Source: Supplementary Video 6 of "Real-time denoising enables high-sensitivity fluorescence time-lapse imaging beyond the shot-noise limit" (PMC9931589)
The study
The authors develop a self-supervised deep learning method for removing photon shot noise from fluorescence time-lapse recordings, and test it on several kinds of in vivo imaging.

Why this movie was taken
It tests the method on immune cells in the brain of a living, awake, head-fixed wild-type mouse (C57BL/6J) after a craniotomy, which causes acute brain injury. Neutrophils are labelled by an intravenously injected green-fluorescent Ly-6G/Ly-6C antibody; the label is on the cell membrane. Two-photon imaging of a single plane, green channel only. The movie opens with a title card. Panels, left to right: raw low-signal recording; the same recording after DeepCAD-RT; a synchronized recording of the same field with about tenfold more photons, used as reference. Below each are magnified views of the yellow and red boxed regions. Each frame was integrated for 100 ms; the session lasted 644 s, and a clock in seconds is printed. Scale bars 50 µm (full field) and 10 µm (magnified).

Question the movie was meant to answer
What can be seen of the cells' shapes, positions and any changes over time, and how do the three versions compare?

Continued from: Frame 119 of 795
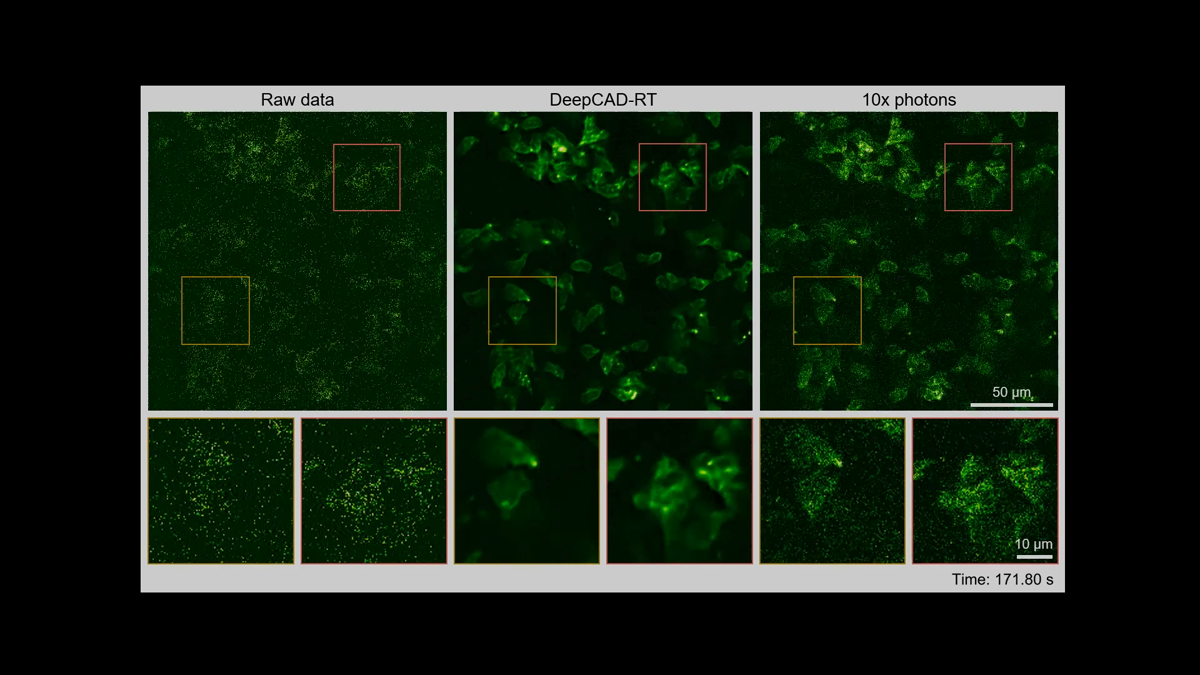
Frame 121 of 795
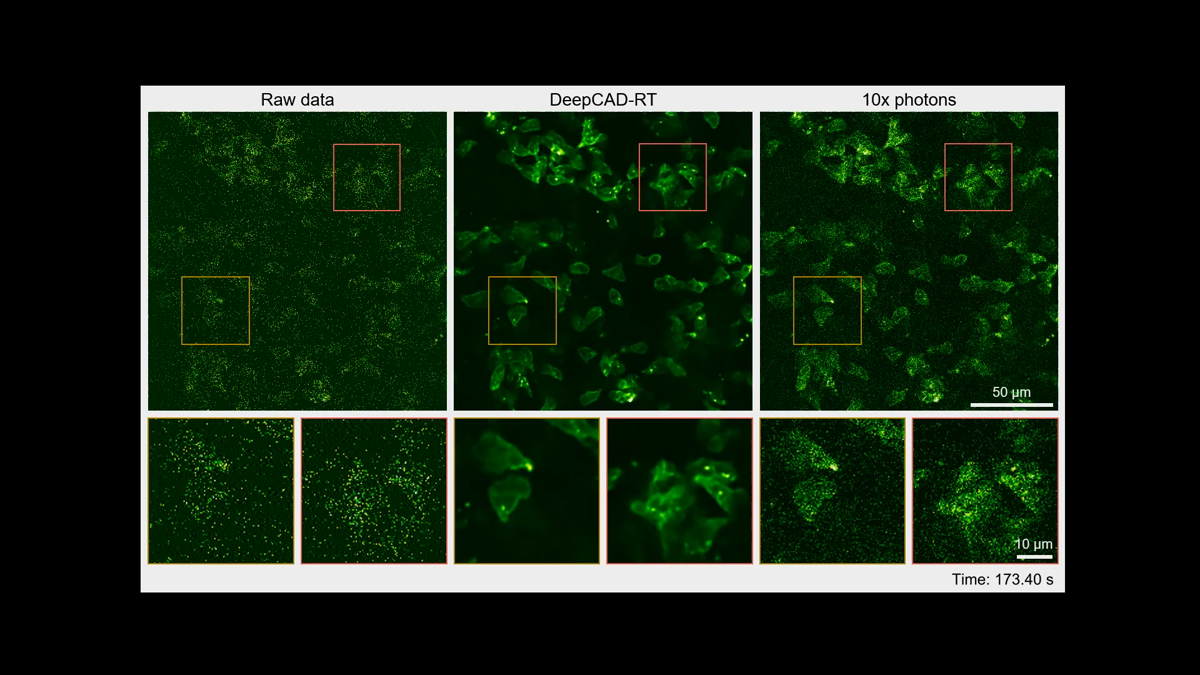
The tissue springs back to where it was, by almost exactly the 2 µm it had been displaced 1.2 s earlier, and the neutrophils return with it. Edges sharpen, the lower yellow-box cell regains its labelled rim around a dimmer interior, and the cell at the red box's left edge slips back out of view. Such a quick, shared reversal is brain movement, perhaps from breathing or a small body movement, and not protrusion and retraction by individual cells.

The lower yellow-box cell now has a nearly closed outline separated from its neighbour by a dark cleft, which strengthens the two-cell reading. In the red box, the upper-right group separates into a flatter upper body and a wedge below it, each with its own bright spots. This favours packed cells over one folded membrane, although the reference is too grainy to confirm the boundary. Below the central cell, the spotted edge of a dimmer cell becomes clearer, more likely by refocusing than by new growth in so short a time.

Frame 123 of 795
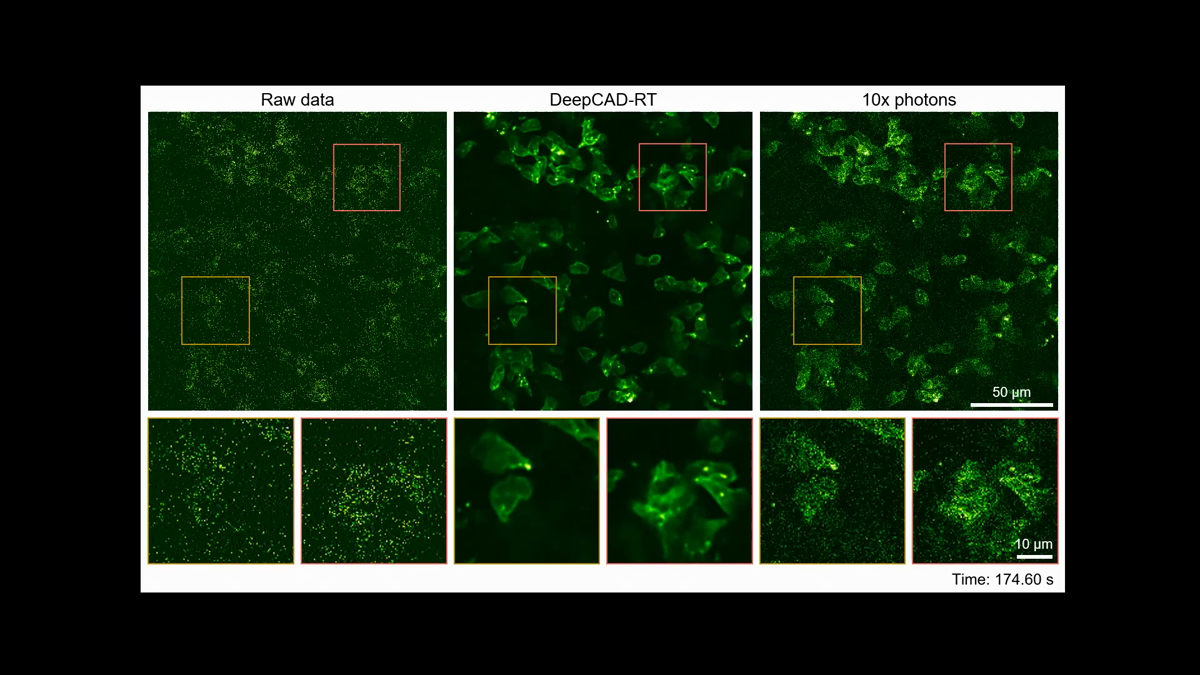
The neutrophils are crawling, and about 9 s of recording is enough to show it. The last 1.2 s step alone adds little, but compared with 165-167 s, over 40% of the labelled area has shifted by more than 1 µm, equally in the denoised panel and the tenfold-photon reference, with fronts extended on one side of many cells and rears drawn in on the other. The fade-in is nearly finished, so later changes in Ly-6G/Ly-6C brightness will be easier to attribute to the cells or focus.

In the yellow box, the lower cell looks rounder and its pointed lower end is less distinct, which could be the start of a turn with the rear pulling in, while the corner cap of its upper neighbour stays close to place.

A small, isolated labelled spot to the left of this pair does not move, in either the denoised panel or the reference. It is a real structure, perhaps a shed membrane fragment or antibody stuck in the tissue, and it shows that the cells move through tissue that has returned to rest. The dark gap beside the red-box tapered process also persists, marking an unlabelled space between cells.

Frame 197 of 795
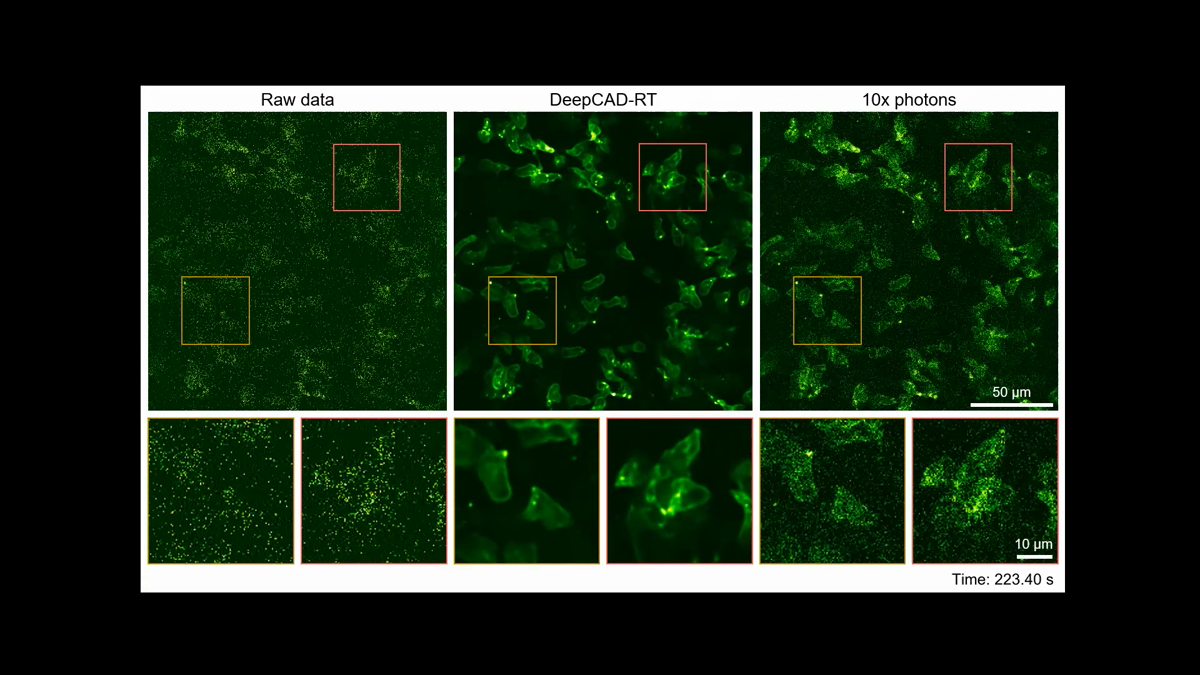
The neutrophils keep crawling, and over 48.8 s many reshape and change neighbours. In the yellow box, the lower cell leaves the upper one behind, confirming two cells, and moves about 11 µm, mostly to the right. This net speed, roughly 13 µm per minute, fits amoeboid migration. The cell first bends, then its narrow, spotted tip swings to the rear while a broader side leads, consistent with actin pushing the front and myosin pulling in the rear.

The upper cell backs away from the contact and then elongates downward. Its bright cap travels about 8 µm with it and ends up opposite the advancing end, strengthening the idea that antibody-bound surface proteins collect at the rear. Meanwhile the small isolated spot to the left stays within about a micrometre, so these are cell movements and not tissue drift. The red-box cluster also changes: one cell approaches from the left but still leaves a dark gap, the right-hand pair stretches out and leaves, and an elongated cell comes in above and touches the group. This looks like local jostling. The tenfold-photon reference supports these shapes; raw data barely outline them.

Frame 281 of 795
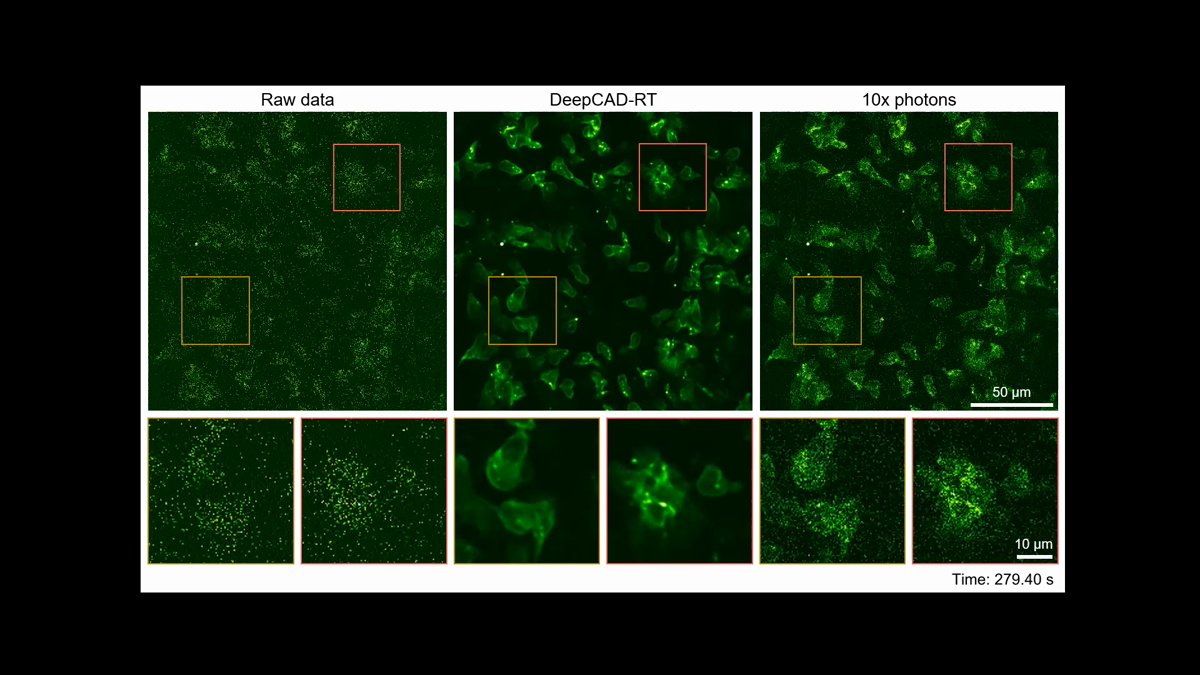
The neutrophils keep crawling, and in the red box the cluster draws together while another cell approaches. By about 240 s the elongated cell above shortens onto the group and the cell from the left reaches it and packs against it, leaving a compact mass about 20 µm across whose edge later becomes ragged again. Meanwhile a cell comes in from the right, its front advancing about 7 µm toward the group in under 30 s with a bright, pointed end trailing. This directly supports label collecting at the rear, probably carried there by cortical flow. The front then draws back and the cell rounds up short of the cluster. In other injured tissues, neutrophils release LTB4 that draws neighbours into swarms (PMC7372224); that could explain the approach, but one cell does not establish it.

In the yellow box, the lower cell bends, spreads and shifts back leftward, so its earlier rightward run was not persistent. From about 240 s a second cell pushes up beneath it, trailing a tapered tail, so part of the broad profile is two cells in contact. A neighbour from above also extends down to the upper cell and meets it at its bright cap, so the narrow-necked lobe there is probably this neighbour. The tenfold-photon reference supports these outlines, but not every internal border in the cluster.

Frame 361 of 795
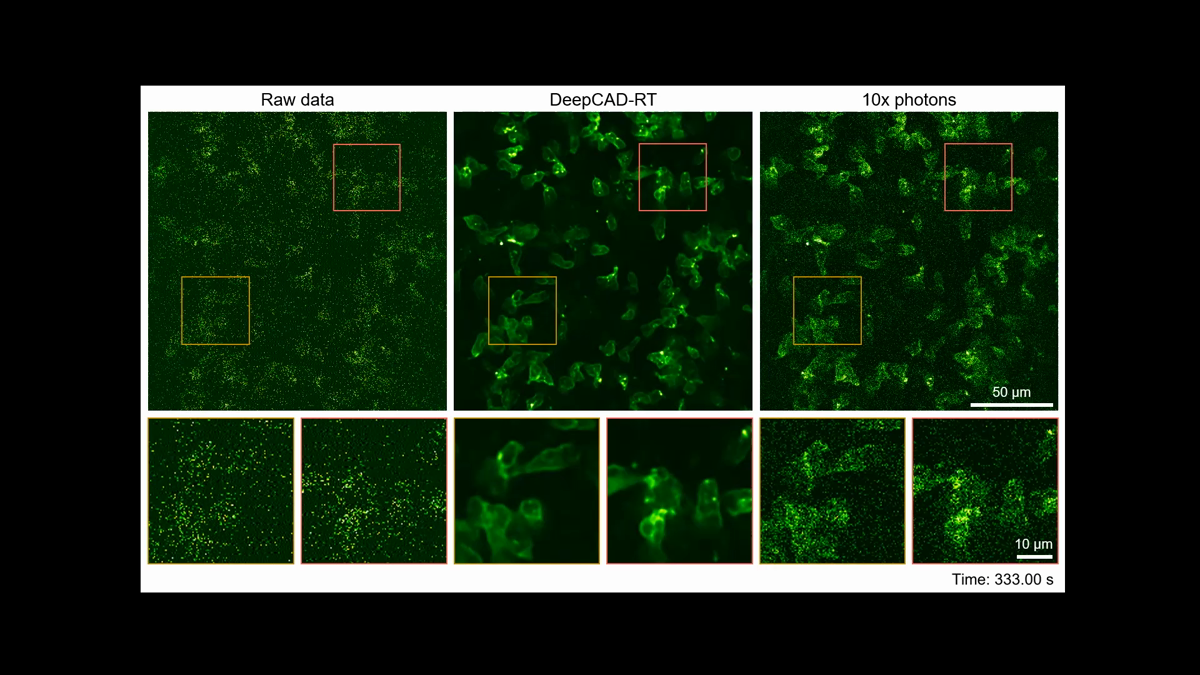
The neutrophils keep exchanging neighbours, and the red-box cluster now loosens instead of growing. A cell reaches it from the left at about 300 s, while a rounded cell emerges from its lower side and stays attached at a bright band. The band could be label swept to the rear of a departing cell, or two membranes pressed together. The cell to the right, which earlier seemed to approach, elongates and turns but leaves a dark gap, so the earlier hint of swarming is weakened: this looks more like cells passing through a crowded site.

In the yellow box, a dim lobe at the side of the upper pair grows after about 300 s into a long process whose tip advances roughly 9 µm in about 30 s, leaving a bright spot at the opposite end. That is close to 17 µm per minute, as expected for a neutrophil polarizing with an actin-driven front. The rimmed profile at its base, shrinking beside the bright spot, is probably the neighbour that had come down from above, so the label there may mark two touching rears. Below, the single broad cell gives way to several adjoining outlines. The tenfold-photon reference supports the elongated shape and the lower group, but not every border between cells.

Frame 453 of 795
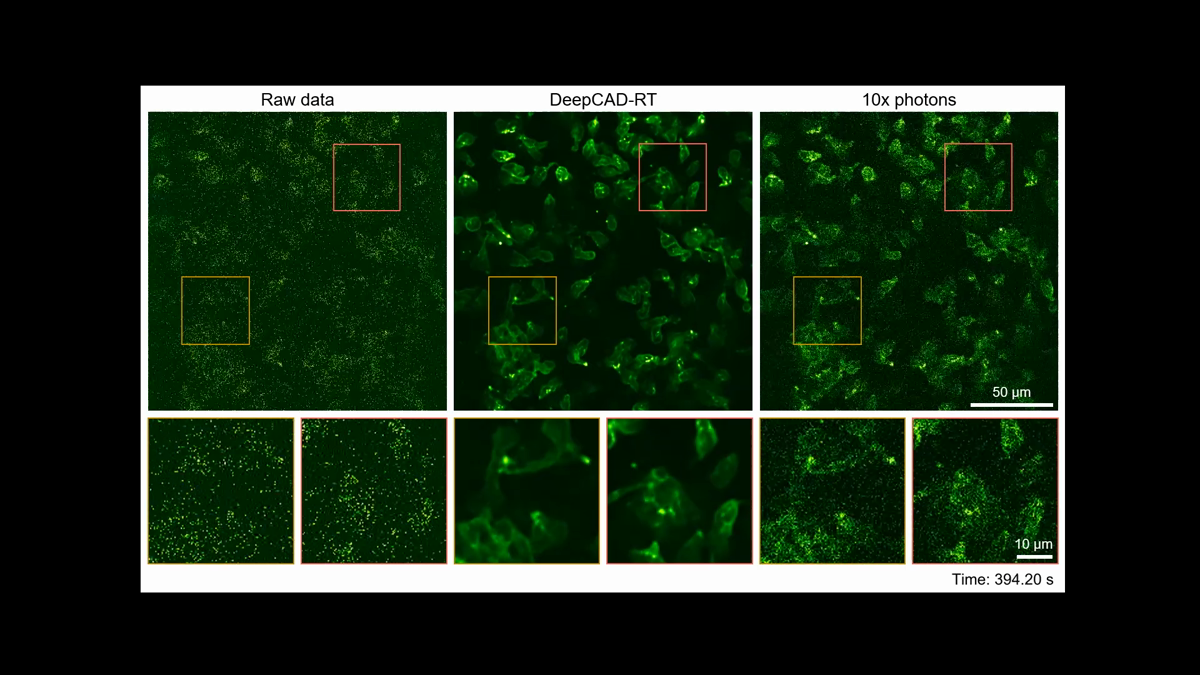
The neutrophils keep crawling, and the red-box cluster loses a member. The rounded cell at its lower side stretches, thins to a neck by about 364 s, then separates and leaves downward. The bright band splits: one spot stays with the cluster, another marks the departing cell's pointed rear. That supports both earlier readings, rearward label and pressed membranes, and suggests adhesion at the contact had to give way before the rear could follow. The cluster's left arm thins to a strand that still reaches it at 394 s, while new cells enter from above.

In the yellow box, the small rimmed profile collapses into one compact bright spot by about 350 s. The long cell's front broadens into a dim, fan-like sheet while this spot barely moves, leaving a thin strand and a cell over 20 µm long. The front probably advances by actin growth while the rear stays stuck; the strand resembles the retraction fibres and tethered tails that neutrophils draw out elsewhere when the rear is slow to detach (PMC13694715). A separate, isolated bright spot drifts about 12 µm toward the strand from the right, at roughly 12 µm per minute, and ends beside it. It may be a fragment or another cell's out-of-plane tail. The tenfold-photon reference supports both spots, but the sheet's edges less clearly.

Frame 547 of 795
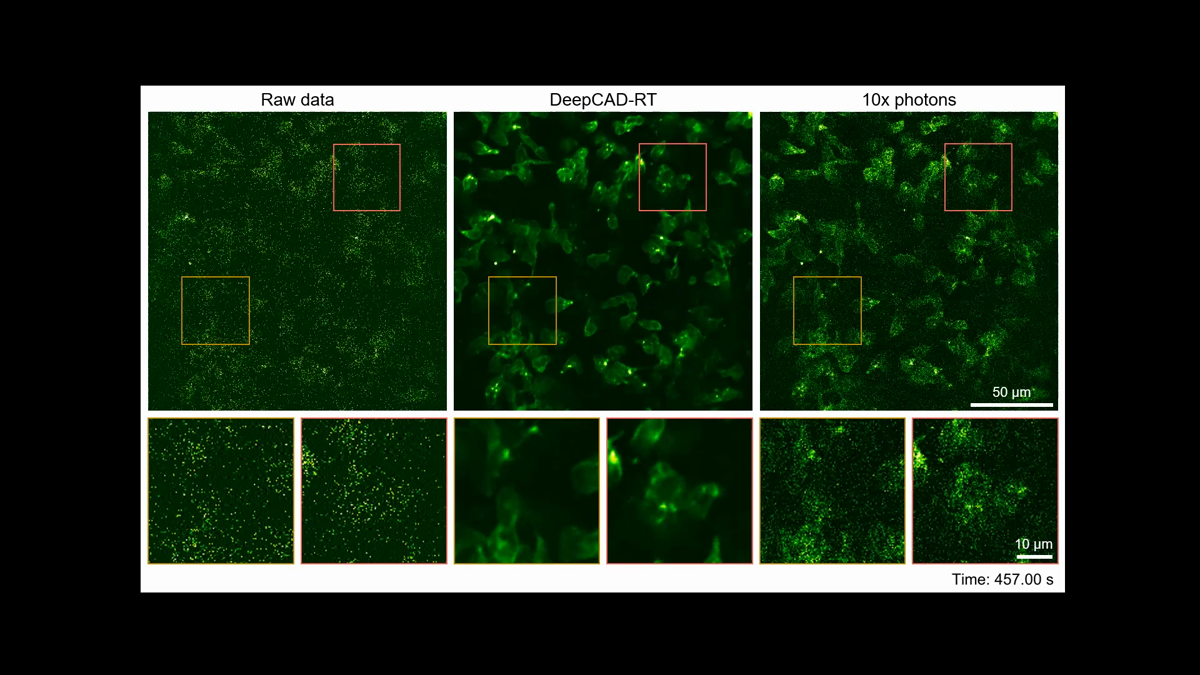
The neutrophils keep crawling, and the red-box cluster gains a cell while its spotted core stays in place. From about 425 s a cell to its right closes the dark gap, meeting the cluster by 447 s with its bright, narrow end still pointing away, so label again marks the rear. Joining after the earlier departure points to turnover at a persistent contact site; a shared attractant or adhesive patch could explain it, but neither is visible. Beside the cluster, label becomes bright enough to show in raw data, probably a dense rear or pressed membranes.

In the yellow box, the fan-like front withdraws upward or leaves the plane while its bright spot moves barely 2 µm. The second spot does not stop: it continues up and left at roughly 17 µm per minute, and a thin strand now runs between the two spots, fading as it lengthens. A membrane tether outlasting the front, like a retraction fibre, would explain a strand with bright ends; the moving spot may be the rear of a cell mostly outside the plane. From the right, a rounded cell enters with its bright end trailing. At 457.00 s the whole field also jolts sideways by about 1 µm, so the last small shift is shared brain movement. The tenfold-photon reference supports the red-box joining, both spots and much of the strand.

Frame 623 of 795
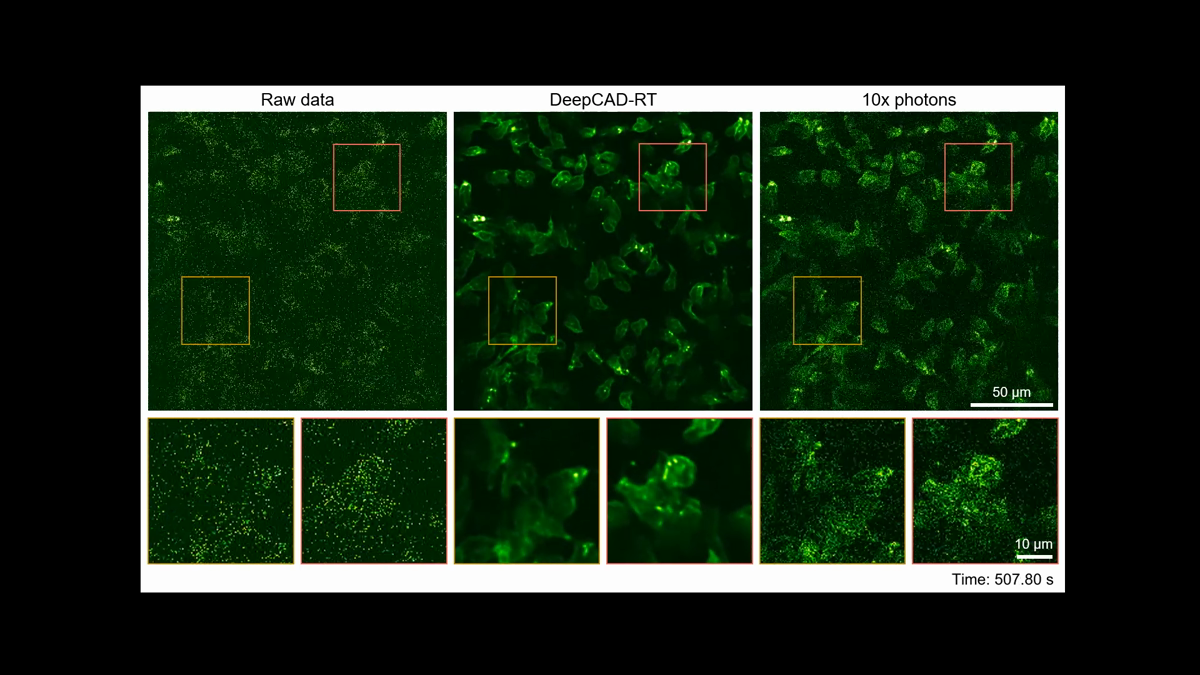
The neutrophils keep recruiting and rearranging at the red-box contact site. The intensely labelled patch at its left edge narrows by about 490 s into the trailing tip of a tapered cell, which slides in and joins the group with that tip pointing away. The patch was therefore probably a dense rear that had been pressed against neighbours outside the box. The cell that joined from the right pulls its tail in by about 5 µm. Above, a lobe of the cluster swells into a rimmed, rounded profile about 10 µm across with a row of bright spots inside, probably a cell rounding up against folded or apposed membrane. Nothing shows that cells fuse.

In the yellow box, the cell from the right crawls in with its bright end trailing, then that end slows near the edge while the body spreads forward and meets dimmer cells by about 498 s. This again fits a sticky rear behind an advancing front. The separate spot reverses and is drawn about 7 µm back to the nearly stationary one as the strand between them shortens and fades, consistent with a recoiling membrane tether. The tenfold-photon reference supports the rounded profile and spots, but not every border.

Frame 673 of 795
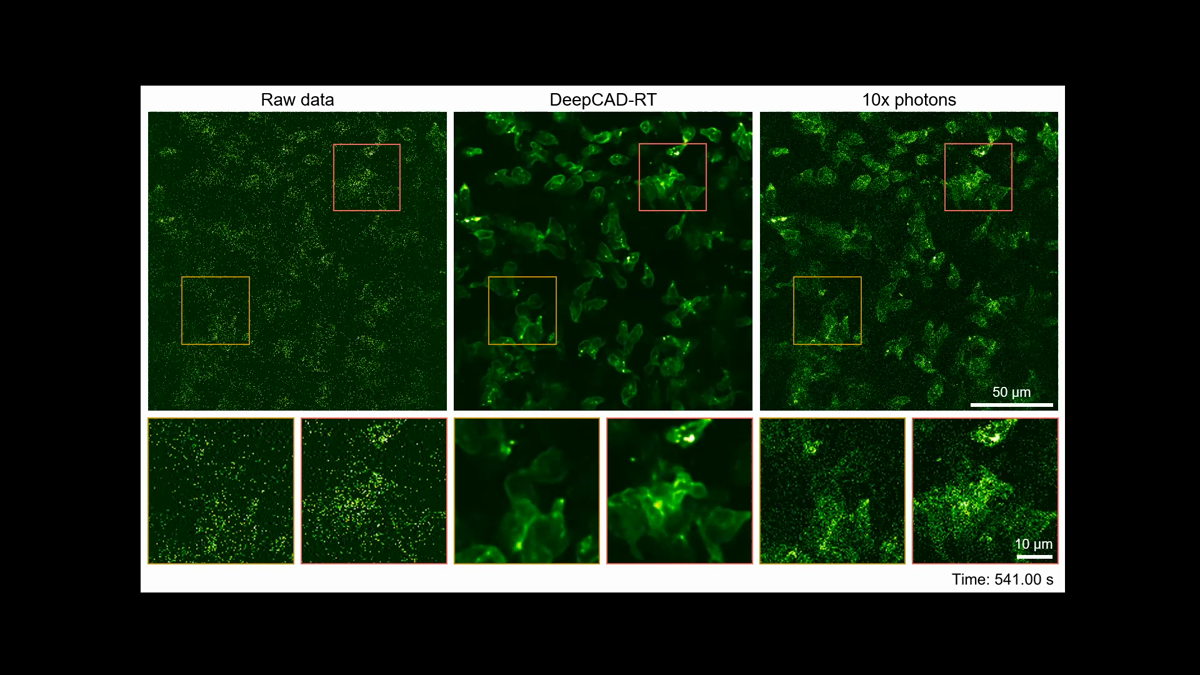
The neutrophils keep turning over at the red-box contact site, where the rounded profile proves temporary. It narrows and sinks toward the cluster by about 525 s, then gives way to short, bright ridges and angular arms by 541 s. This weakens my earlier reading of a cell rounding up: a cell squeezing among its neighbours, its membrane folded or pressed against theirs, fits better, though a cell leaving the plane remains possible. Dimmer cells spread in along the lower side as broad, pointed sheets, so the cluster widens while its core gains label, probably where membranes overlap. From above, a cell loaded with intense puncta enters by about 520 s but stays separated by a dark gap.

In the yellow box, the sticky rear finally lets go: its bright tip moves about 10 µm down and left toward the body, as myosin-driven retraction would produce. As the bodies crowd together, a bright, straight seam forms between them after about 525 s, probably two labelled membranes pressed side by side. The thin-rimmed lobe above, already present at the start, draws away to the upper right and trails a narrow stalk, so it is probably a separate dim cell. The two upper spots stay nearly still. The reference supports the puncta, the seam and the tail's shift, but not every border.

